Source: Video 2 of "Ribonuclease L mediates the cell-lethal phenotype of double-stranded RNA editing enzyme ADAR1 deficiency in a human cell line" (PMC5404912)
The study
The authors use CRISPR/Cas9 to knock out genes of the double-stranded RNA response in human A549 lung adenocarcinoma cells, and test how RNase L, an RNA-cutting enzyme, and ADAR1, an RNA-editing enzyme, bear on cell survival.

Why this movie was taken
It is one of four movies in which RNASEL knockout cells, or cells lacking both RNASEL and ADAR1, receive a lentivirus carrying either normal RNase L or the catalytically inactive mutant R667A. This one shows RNASEL knockout cells (ADAR1 intact) given the R667A mutant, with no double-stranded RNA added. Single panel from an IncuCyte live-cell imager: grey image of the cells with two dyes. Sytox-Green (green) enters only dead cells; Syto 60 (red) enters all cells and is used to count the total; overlap can look yellow. The printed clock runs from day 0, 0:00 to day 3, 0:00 after transduction; 25 frames, so about 3 h apart if evenly spaced. Scale bar 200 µm; field 0.95 x 0.71 mm.

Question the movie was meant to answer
How do the number, appearance and dye labelling of the cells change, if at all, over the three days after transduction?

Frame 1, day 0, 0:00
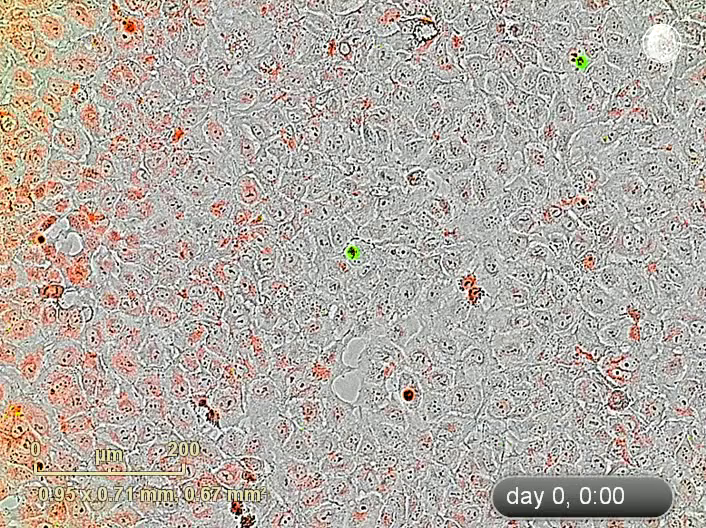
These are A549 lung epithelial cells growing as an attached sheet, and the system under test is their double-stranded RNA alarm. In such cells, OAS enzymes that bind double-stranded RNA make 2-5A, which pairs RNase L molecules into an active nuclease; the nuclease cuts ribosomal and messenger RNA, and sustained cutting can drive apoptosis. ADAR1 edits adenosines to inosines in the cell's own duplex RNA, which weakens the pairing and helps keep the alarm silent. These cells lack RNase L but retain ADAR1, and the lentivirus returns only R667A, which cannot cut RNA. With no double-stranded RNA added either, this is a control for whether transduction, or the RNase L protein without its catalysis, harms cells.

At time zero little or no R667A should have been made yet. The sheet is healthy and nearly confluent: flattened, polygonal cells abut one another, with nucleoli visible as dark spots in their nuclei and only a few small gaps. Just two cells clearly take up Sytox-Green, so membrane rupture is rare. A few dark, rounded or contracted bodies carry Syto 60 but exclude Sytox-Green; they could be cells rounding for division, cells in early death with intact membranes, or debris without accessible DNA. Syto 60 is otherwise patchy and stronger along one edge, probably partly from uneven background, so its intensity alone does not report cell density here.

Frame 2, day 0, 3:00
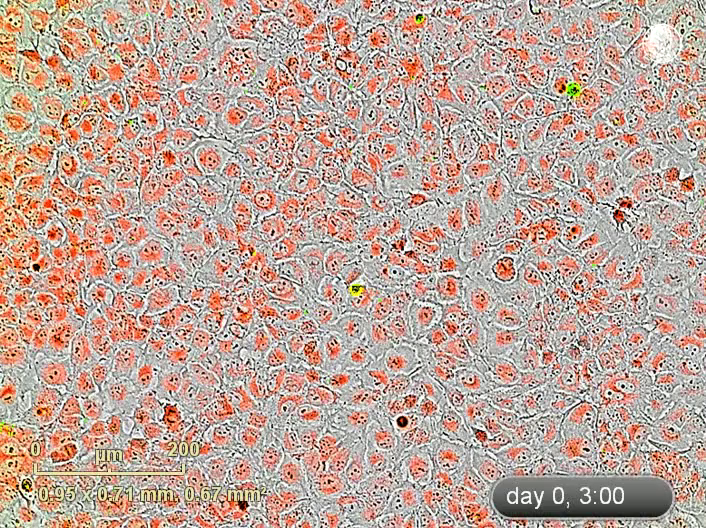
The living cells are taking up Syto 60, a membrane-permeant nucleic acid dye. Labelling that was faint and patchy at time zero now marks most cells across the sheet, mainly in their central cytoplasm and over or beside the nuclei. The earlier patchiness therefore probably owed much to incomplete dye loading, as well as uneven background. Three hours is too short for A549 cells to multiply this much, and cell density looks similar, so the gain reports staining, not growth.

The cells stay flat, with clear nucleoli, and several small gaps in the sheet have closed, probably because neighbours spread or crawled into them. Sytox-Green still marks only a few cells. The central dead cell now carries both dyes, and one near the top edge may simply have entered as the field shifted. Lentivirus must still enter, reverse-transcribe and integrate, so little R667A is probably present; this shows early tolerance of transduction and dyes, not yet of the mutant protein.

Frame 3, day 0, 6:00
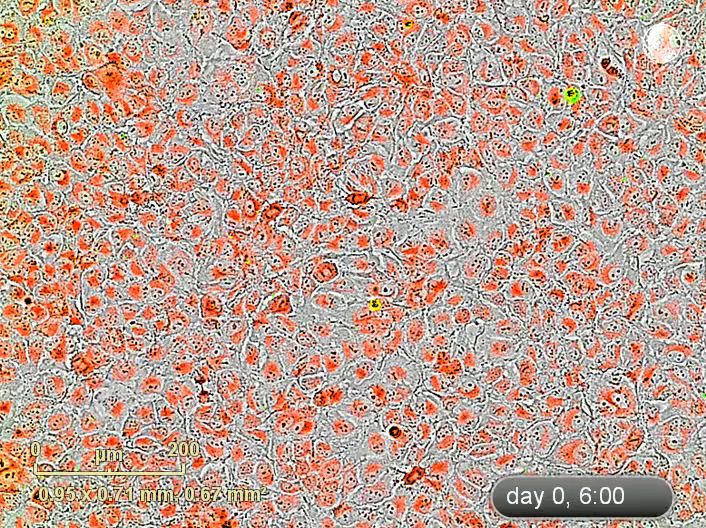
The living cells keep loading Syto 60, and the dye now settles more sharply in a cap of cytoplasm beside the nucleus, leaving many nuclei paler with their nucleoli distinct. The cap could reflect RNA-rich cytoplasm or dye held in mitochondria or endolysosomes; the frames cannot separate these. Cell density is still similar, so the gain remains a staining change.

The sheet is also motile: neighbours have rearranged, and the central dead cell has moved differently from other dead bodies, so crawling cells probably carried it along. A few scattered cells are contracted and strongly Syto 60-labelled, yet exclude Sytox-Green, so their membranes are intact; they could be rounding for division or becoming stressed.

Sytox-Green still marks essentially the same few dead cells, with no wave of membrane rupture. Because R667A is probably still scarce, this again shows tolerance of transduction and dyes rather than of the mutant protein.

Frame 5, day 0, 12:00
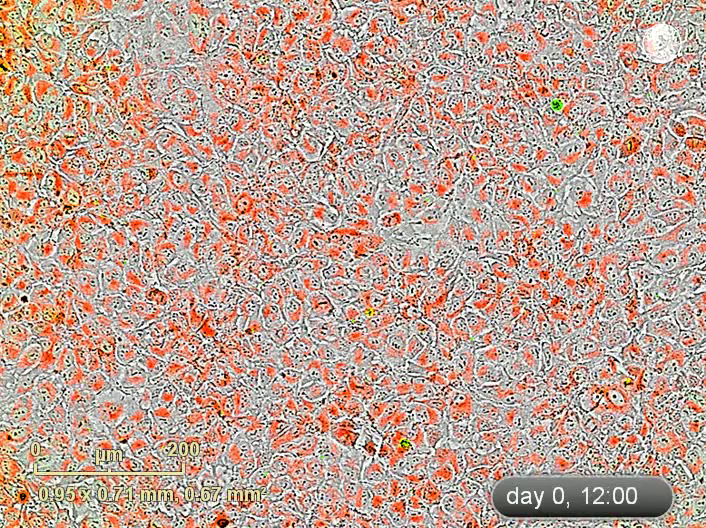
The sheet is remodelling and probably beginning to divide, while death stays isolated. Most of the contracted, strongly Syto 60-labelled cells seen at 6 h have gone from view without leaving Sytox-Green-positive remains. This supports transient rounding, often for mitosis, over widespread stress. A rounded cell near the right edge now shows a dark central bar resembling a metaphase plate. Cells look smaller and more tightly packed in places, consistent with some proliferation, though crawling also redistributes them.

One cell did lose its membrane barrier: a dark ball low in the centre, already rounded at time zero, excluded Sytox-Green through 6 h, became strongly positive by 9 h, then condensed and dimmed by 12 h. It therefore stayed rounded yet impermeable for at least 6 h before its membrane failed. That would fit apoptosis with secondary necrosis, but its shrinkage was not filmed, so the route stays open. Older corpses also dim, probably as their DNA degrades or disperses.

Syto 60 loading has stopped rising, and many cells look paler, perhaps through redistribution or dilution. R667A expression may be starting, but nothing here shows it.

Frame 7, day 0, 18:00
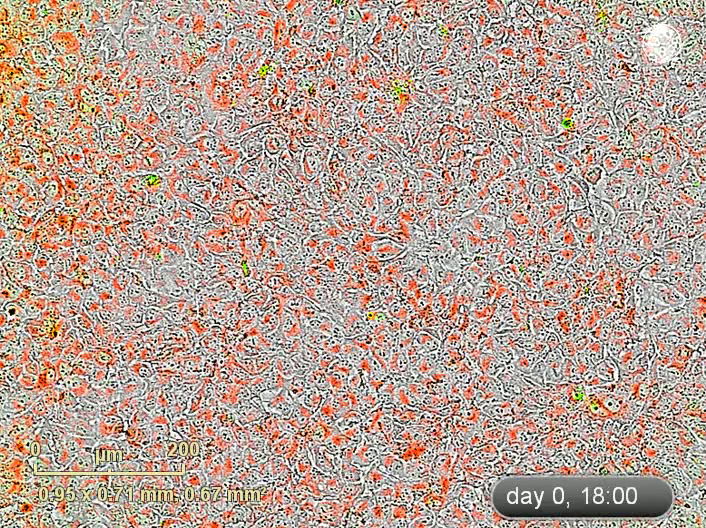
The sheet is becoming more crowded, and cell division is probably the main reason. Two small, rounded cells lay side by side near the central gap at 15 h, like daughters just after mitosis. By 18 h no rounded pair remains there and the gap is largely filled, consistent with them flattening back into the sheet. Across the field, nuclei with clear nucleoli now sit closer together and cells occupy less area each.

Syto 60 per cell keeps falling. Halving of the dye at division may contribute, but so fast and general a loss probably also involves efflux, redistribution or bleaching; the total cell number is not falling.

Sytox-Green marks several more scattered cells and fragments, still a tiny minority. On the left, a dark, compact cell probably became permeable by 15 h and condensed by 18 h. Crowding, transduction or ordinary turnover could explain this slight rise. R667A may now be accumulating, but there is no widespread death.

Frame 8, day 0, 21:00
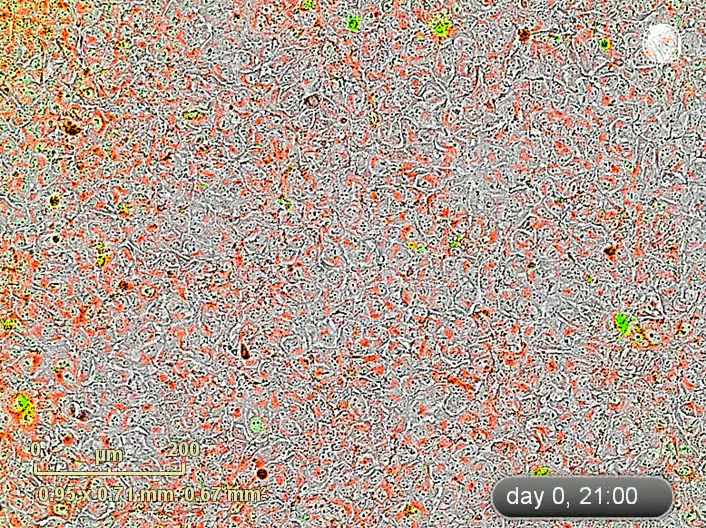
The sheet keeps crowding while losing very few cells. Nuclei with distinct nucleoli lie slightly closer together and cell borders enclose smaller areas, consistent with continued division, although three hours is a short span. Syto 60 per cell falls again and shrinks to small perinuclear patches, so dye loss still outpaces any rise in cell number.

Death remains scattered. The viewed area shifted by about 100 µm between frames, and allowing for that, most Sytox-Green-positive bodies match cells already permeable at 18 h; at least two others simply entered at the edges. Two of the old bodies, one near the top and one at right, have become larger and brighter, probably swelling or taking up more dye. A dark, compact cell near the top that was barely labelled is now strongly Sytox-Green-positive. By contrast, a flat cell at lower left, its nucleoli still sharp, is admitting a little dye across its whole nucleus without having contracted, so membrane failure does not always follow shrinkage. Several other cells have newly become dark, contracted and Syto 60-rich while excluding Sytox-Green. They are either rounding for mitosis or in early death; the clumpy one at upper left looks more like dying.

If R667A is now accumulating, it is not causing widespread death.

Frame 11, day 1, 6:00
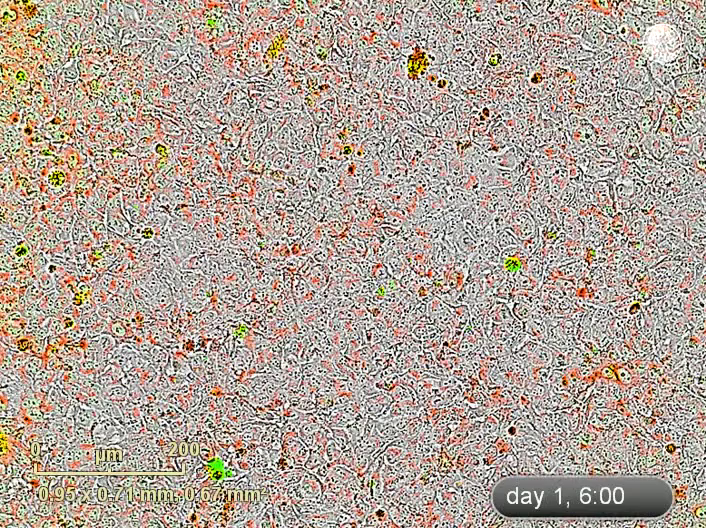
A slow trickle of cell death is now clearer, and cells are dying in at least two ways, but the sheet around them stays intact and crowded. The clumpy upper-left cell proved to be dying: it largely excluded Sytox-Green at 21 h, then took up more over 24 to 30 h. The spindle-shaped cell at lower left rounded up, became Sytox-Green-positive by 27 h, then faded. A cell right of centre contracted first and admitted the dye only at 30 h, while another near the left edge shrank and seemed to break into small bodies. That order favours apoptosis followed by secondary necrosis, although no caspase marker confirms it.

The flat cell below the spindle-shaped one did the reverse. Its nucleus was strongly labelled by 24 h with nucleoli still outlined, and a dark, rounded body lay there at 27 h before a bright, swelling corpse at 30 h. Permeability before shrinkage looks more like primary necrosis.

Some corpses condense and dim within a few hours, so Sytox-Green can miss deaths at any one time. Living cells keep losing Syto 60 without thinning out.

R667A is probably being expressed by now, but the deaths remain scattered among flat neighbours with clear nucleoli. Crowding, transduction or dye stress could explain them; cleavage by RNase L should not, because these cells lack the active enzyme.

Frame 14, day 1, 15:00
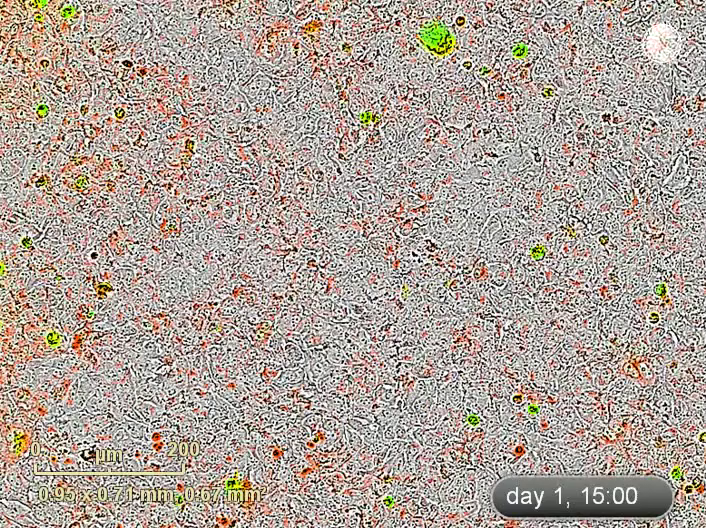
Cell death has picked up modestly, yet the sheet replaces or covers its losses and stays closed. Near the top, a dark, clumped, Syto 60-rich body lay at 30 h where a permeable corpse had been since about 18 to 21 h. By 33 h this mass was brilliantly Sytox-Green-positive and about 45 µm across, already at its largest; it then smoothed into a ball and shrank slowly to 39 h. It may hold more than one dying cell. The dead cell beside the scale bar ballooned to nearly 40 µm at 33 to 36 h, then largely lost its signal by 39 h. Such swelling suggests a lytic end stage; in the scale-bar cell, permeable while still flat, primary necrosis is the likelier route.

On the left, the upper-left cell that was already permeable flared at 36 h and lost most of its signal by 39 h, as if it burst. A compact cell nearby, only weakly labelled at 33 h, flared and faded in the same way. Two newly permeable cells at lower right probably come from a contracted cluster there. Some corpses thus lose their label within 3 h, probably through DNA loss or detachment, and no holes open where they vanish, so neighbours probably close beneath them.

Living cells remain densely packed and still lose Syto 60. With R667A probably expressed, death remains confined to a small minority, pointing to turnover, crowding or dye and viral stress over general toxicity of the protein.

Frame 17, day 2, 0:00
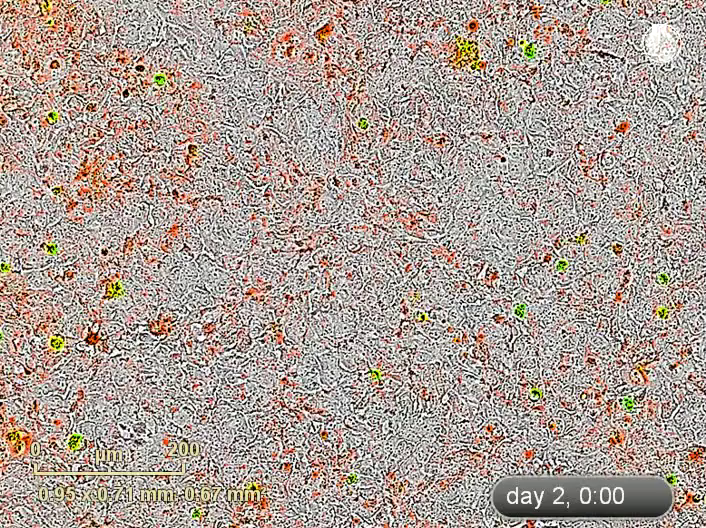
Cell death continues at a similar low level, with new deaths roughly balanced by fading corpses, and the sheet stays packed. Near the upper left, one contracted cell became Sytox-Green-positive by 42 h and had lost the signal by 48 h, perhaps leaving a small dark remnant; a dark neighbour became permeable at 45 h. A cluster of small Syto 60-rich bodies beside a dead cell near the top at 45 h has largely dispersed by 48 h, resembling apoptotic blebs. At lower left, two cells have contracted and still exclude Sytox-Green, so they may die next.

The large swollen mass near the top collapsed into a clumped remnant and lost more than half of its Sytox-Green signal, as expected if it burst or leaked. Clearance is uneven, since several corpses on the left have kept their signal for nine hours.

A small gap that opened on the left by 45 h closed by 48 h, so living neighbours still spread. Their Syto 60 is no longer clearly falling. R667A itself remains unmeasured, but general toxicity is still not apparent.

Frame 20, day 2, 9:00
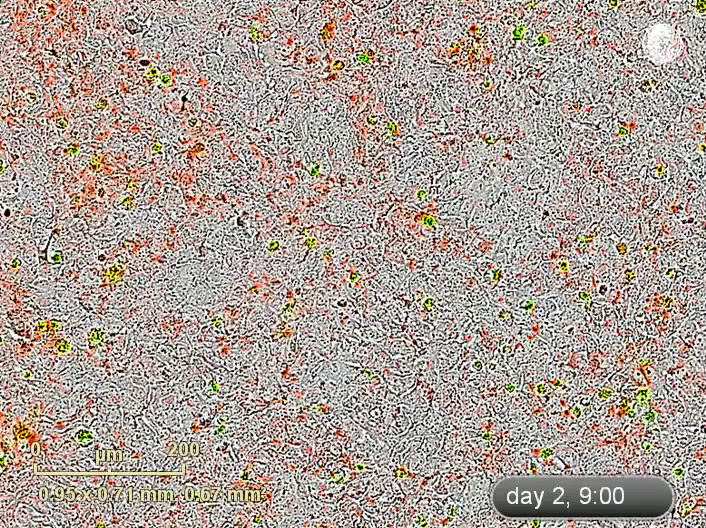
Cell death now outpaces corpse clearance, so the balance seen at 48 h has broken. Sytox-Green-positive bodies have roughly tripled in 9 h, from about 20 to 60, with newly permeable cells in most regions. Several clusters stand out: a group at lower right grew mainly between 51 and 54 h, a pair appeared near the centre by 54 h, and more followed at upper left. The bodies are also smaller, with a median area about half that at 48 h, so the total labelled area has only about doubled. Shrunken cells or apoptotic fragments would explain this, and the number of bodies probably overstates the deaths.

Of the two contracted cells at lower left, one was permeable by 51 h. The other is no longer contracted and left no obvious corpse, so it may have divided or re-spread.

Most cells still exclude Sytox-Green, and the sheet stays densely packed with only small gaps. Crowding, exhausted medium, or accumulated dye and viral stress probably drives the rise. RNase L cleavage still cannot, but without an untransduced comparison here, a modest R667A effect cannot be excluded.

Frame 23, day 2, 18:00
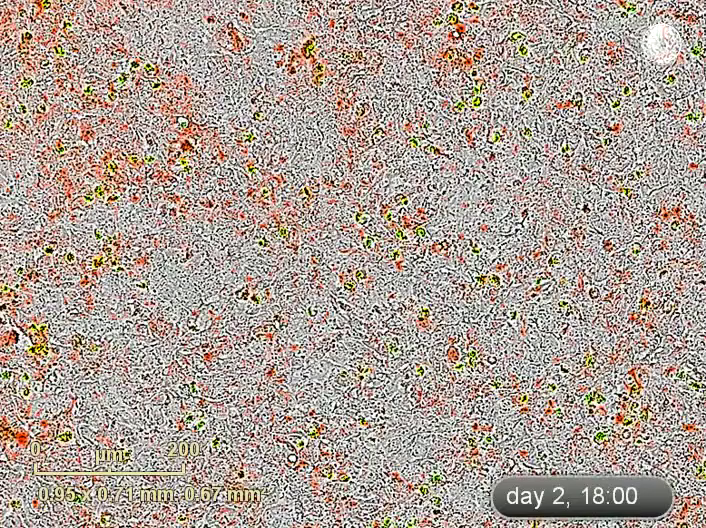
Death continues, but the population's total dead-cell signal has levelled off and the sheet does not break up. Sytox-Green-positive bodies are somewhat more numerous by 66 h, yet they are smaller and dimmer and together cover no more area than at 57 h. New deaths are therefore probably being offset by fading and fragmenting corpses. The central pair has become a cluster of about eight bodies, mostly between 57 and 63 h, and another group has formed near the top right. These clusters could reflect neighbours dying close together, or fragments of fewer cells.

Two dark, contracted cells left of centre still excluded Sytox-Green at 60 h; one was permeable by 63 h, and both looked fragmented and only weakly labelled by 66 h. That again fits shrinkage before membrane failure. Some older corpses on the left dim or disperse, while the lower-left group persists.

Living cells remain densely packed and closed the gap beside the dead cell on the left by 60 h. Crowding and exhausted medium remain likely causes, although R667A or dye and viral stress could contribute. Most of the R667A-transduced population is still alive.

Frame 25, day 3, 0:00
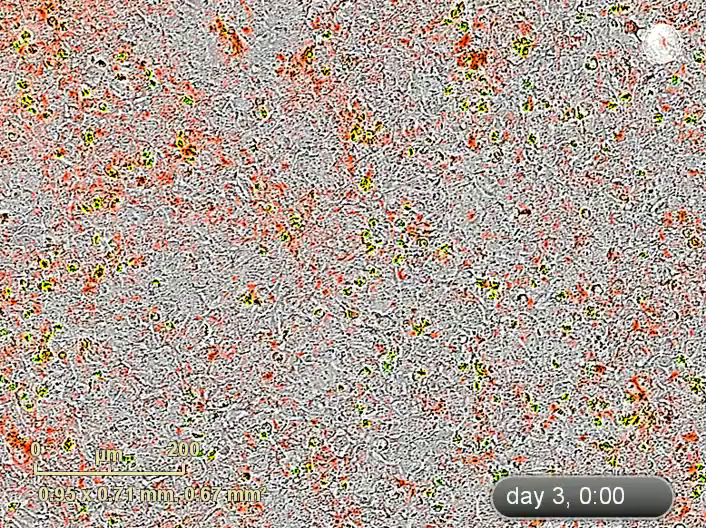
Scattered death continues to the end, but only slowly, and the sheet survives it. A Syto 60-rich clump at upper left still largely excluded Sytox-Green at 69 h and carried several permeable bodies by 72 h. A new cluster also became permeable left of the top centre between 69 and 72 h, where there had been Syto 60-rich material but little Sytox-Green. Both fit contraction before membrane failure, possibly with fragmentation. Elsewhere the central cluster persists, and the group near the left edge has loosened into scattered bodies, so there is little net rise in labelled bodies since 66 h.

Living cells still fill the field, with no lasting holes, so over three days the population crowded while Syto 60 faded and a minority died. These cells, probably expressing R667A, therefore tolerate transduction and the inactive protein without collapse. Late death probably reflects crowding and culture stress. In the companion movie, the same cells given active RNase L keep a closed sheet with similar scattered death, so with ADAR1 intact the enzyme's activity makes no obvious difference here.

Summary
In A549 cells, double-stranded RNA makes OAS enzymes produce 2-5A, which activates RNase L to cut RNA and can lead to apoptosis; ADAR1 editing helps keep this alarm silent. These cells lack active RNase L, retain ADAR1 and received only inactive R667A, so the final cutting step is missing.

At time zero they formed a nearly confluent sheet with two clear Sytox-Green-positive cells. Syto 60 loaded living cells over 3 to 6 h, began to fall by 12 h and reached a low plateau by about 39 h. Meanwhile the cells packed more tightly, probably by dividing, and neighbours closed small gaps. Single cells died throughout. Several contracted before their membranes failed, which suggests apoptosis with secondary necrosis; at least one was permeable while still flat and later ballooned, more like primary necrosis. Corpse clearance roughly balanced new death near 48 h, then Sytox-Green-positive bodies about tripled by 57 h. Afterwards their number rose slowly while total labelled area levelled off, as bodies became smaller and dimmer. The sheet never broke up. Crowding, spent medium, dye or viral stress could explain the late death.

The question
The living population became denser, mainly over the first day or so (0, 12 and 30 h), and remained a closed sheet at 72 h. Cells looked smaller and more tightly packed, without general rounding or detachment. Syto 60 covered about 3% of the field at the start, 26% at 6 to 9 h and 4% at 39 h while density did not fall, so its intensity cannot serve as a cell count here. Sytox-Green-positive bodies rose from two to about 20 at 48 h, 60 at 57 h and 80 to 100 at 72 h, many small and possibly fragments.

The movie answers the descriptive question clearly, except for exact live and dead counts. R667A expression is unmeasured and no untransduced cells are shown. In the companion movies, the same cells given active RNase L look much like these. Of the cells also lacking ADAR1, those given R667A keep a closed sheet, whereas those given active RNase L round up and open large bare areas from about 40 h. Collapse therefore goes with active RNase L and loss of ADAR1 together, and R667A alone is not broadly toxic.

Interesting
Living cells lost Syto 60 between 12 and 39 h faster than division alone readily explains. The companion populations loaded and lost it too, so R667A is not needed for the loss. Efflux, redistribution or bleaching could contribute. I am confident of the loss, not its cause; dye-efflux inhibitors, reduced illumination and a stable nuclear reporter would separate these. The dye could also add stress: a related dye, SYTO 13, killed cultured neurons within 3 h (PMC3599614), though nothing here shows that for Syto 60 in A549 cells. Dye-free wells would test it.

Late Sytox-Green-positive bodies cluster, as near the centre and left of the top centre at 72 h. Their median area at 63 h was under half that at 48 h, which favours fragmentation or condensation for part of the rise. Dying cells might also harm neighbours or share local stress, or corpses might be swept together. I am moderately sure of the clustering and unsure why. Tracking nuclear-labelled cells with a caspase reporter, with and without caspase inhibition, could tell.

The sheet stays closed as cells die, and some corpses fade within 3 h while others persist for nine or more. In MDCK epithelia, neighbours push protrusions beneath an apoptotic cell and seal the base before squeezing it out (PMC7810754). Gap closure is visible here, but extrusion and engulfment are guesses; confocal imaging of membrane- and actin-labelled cells, with actomyosin or Rac1 inhibition, would test them.

